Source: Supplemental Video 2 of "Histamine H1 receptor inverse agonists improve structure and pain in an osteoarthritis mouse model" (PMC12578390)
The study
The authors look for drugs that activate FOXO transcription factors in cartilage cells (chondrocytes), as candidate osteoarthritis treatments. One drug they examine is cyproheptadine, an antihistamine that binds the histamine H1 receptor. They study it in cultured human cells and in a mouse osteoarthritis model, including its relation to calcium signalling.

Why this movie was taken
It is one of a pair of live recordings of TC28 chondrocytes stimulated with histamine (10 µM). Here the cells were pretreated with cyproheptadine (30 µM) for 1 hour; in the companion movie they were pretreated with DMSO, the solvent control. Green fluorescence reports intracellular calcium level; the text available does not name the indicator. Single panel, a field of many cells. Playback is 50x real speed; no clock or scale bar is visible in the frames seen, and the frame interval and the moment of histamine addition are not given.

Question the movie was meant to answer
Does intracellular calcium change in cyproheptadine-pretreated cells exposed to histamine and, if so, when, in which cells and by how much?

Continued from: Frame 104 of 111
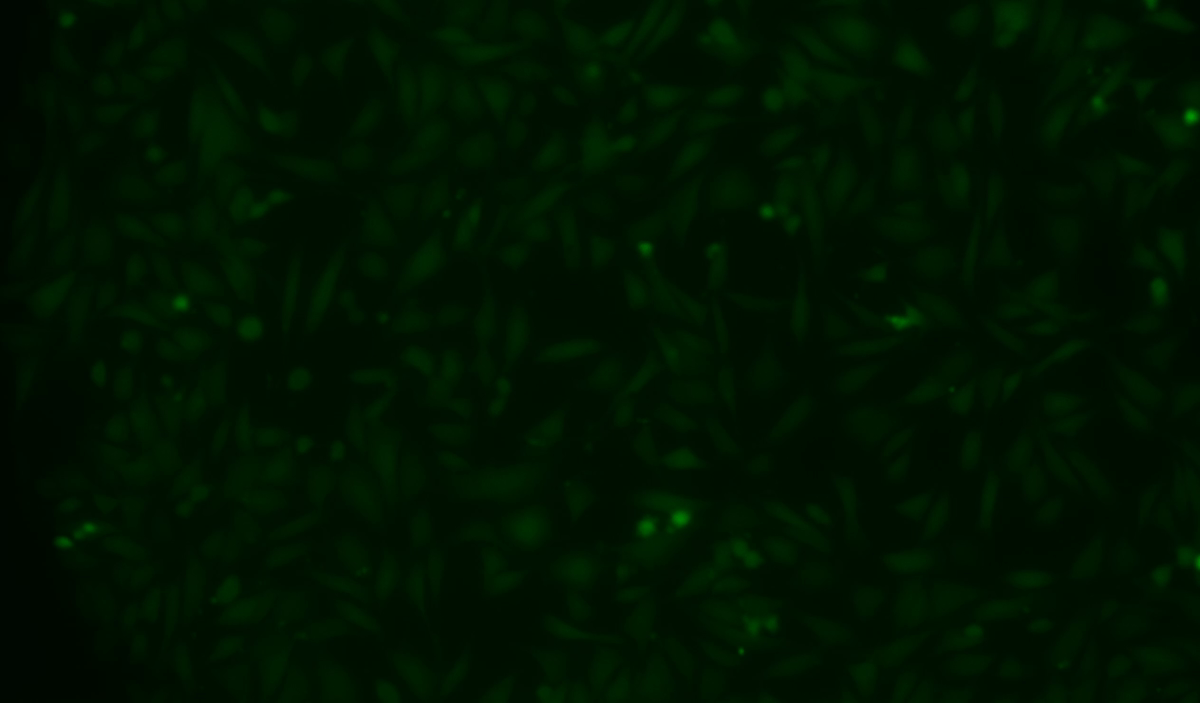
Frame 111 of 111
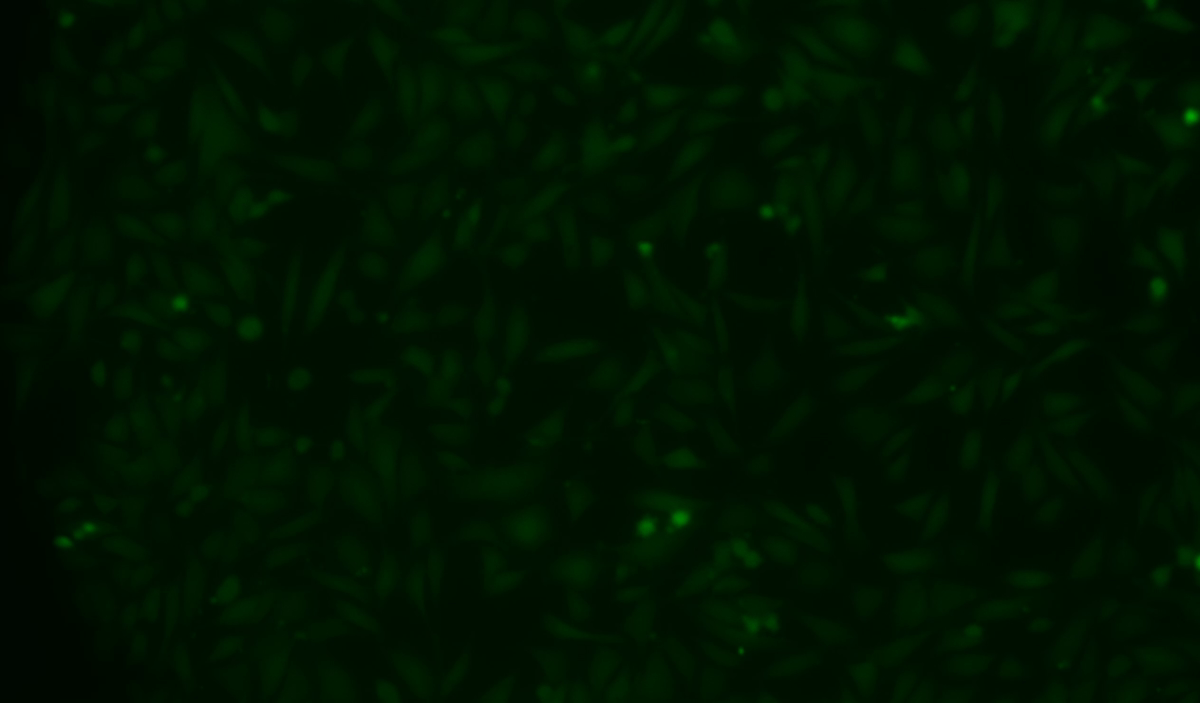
The chondrocytes end the recording at resting calcium: spindle-shaped and polygonal cells hold their dim signal, and the large spread cell shows no second rise. One rounded cell draws in from an oval to a more compact shape and brightens slightly partway through. Rounding thickens a cell and puts more dye in the light path, so shape probably explains this. A small calcium rise driving the contraction cannot be excluded, but none of its neighbours follows.

Across the recording, then, there is no population-wide histamine response, only one slow elevation in a single cell that began before histamine probably arrived. Nearly every cell in the DMSO-pretreated companion gave a large, rapid rise, so the hour in cyproheptadine very probably stopped histamine's H1–Gq–IP3 signal from producing detectable store release. The movie cannot separate receptor block from a smaller releasable store or from effects on other receptors and channels. It also says nothing directly about FOXO activation; in the authors' model, as described in a commentary, H1 inhibition changes calcium exchange between the endoplasmic reticulum and the cytosol, which lowers AKT activity and lets FOXO3 enter the nucleus (PMC12578381).

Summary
In chondrocytes with active H1 receptors, histamine normally drives Gq, phospholipase C and IP3, releasing calcium from the endoplasmic reticulum; store-operated entry can prolong the rise, and pumps restore rest. Cyproheptadine should stop this at the receptor. At frame 1 most attached TC28 cells gave a low, even calcium signal, while some rounded cells and one large spread cell were brighter. The large cell brightened smoothly to about one and a half times its starting signal at frames 13 to 15, then faded, fast at first, and levelled off by about frame 76 a little above most neighbours. This is probably a slow calcium elevation and recovery. It ended at about 40% of its frame 1 signal, when the typical cell kept about 85%, so it was probably already raised before recording, or the cell lost dye late. At frame 13 loose material swept past and loose cells jumped, probably as histamine was added. The other cells showed no peak, wave or oscillation, only a small shared early brightening, also present with DMSO alone, and later dimming, probably bleaching. Real times cannot be assigned because the frame interval is not given.

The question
Largely yes, as a negative answer. Following about 370 cells through every frame, I found no population-wide calcium response. Between frames 12 and 16, across the probable moment of histamine addition, the typical cell changed by under 2% and none clearly rose. In the DMSO-pretreated companion every cell followed brightened after a similar disturbance at frame 12, typically more than threefold by frame 15. Cyproheptadine pretreatment therefore very probably abolished the detectable response. The only clear calcium-like change here, in the large cell, began before the disturbance, so histamine did not start it. Size in calcium units cannot be given without calibration, and each condition is one dish. H1 block is the likeliest cause, but the drug also reduced, without abolishing, the thapsigargin response in the companions, so a smaller releasable store or weaker entry could contribute. A receptor that bypasses H1, such as one for ATP, would test this in the same cells.

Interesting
First, one large cell had a slow, isolated signal change beside quiet neighbours, and its fall began soon after the probable histamine addition. It could be a spontaneous calcium episode that happened to end then, or early injury with dye loss. I am confident of the signal change, less of its cause. A ratiometric indicator with a viability dye would separate these.

Second, spontaneous activity looked very low. Individual cells flared often in the DMSO-only companion, but here only the large cell changed convincingly. Cyproheptadine, as an inverse agonist, might quiet constitutive H1 signalling (PMC12578381). My confidence is low, because the DMSO-pretreated companion was also quiet before histamine, so dishes may simply differ. Longer baselines in replicate dishes would test it.

Third, a cell beside the large one became lopsided between about frames 62 and 111: one end kept its signal while the other dimmed. This could be local thinning, overlap with another cell, or local calcium. A calcium-insensitive volume dye and confocal stacks would test it. Scattered rounded cells also stayed brighter than attached cells; such cells are present after DMSO too, so they are not specific to the drug.

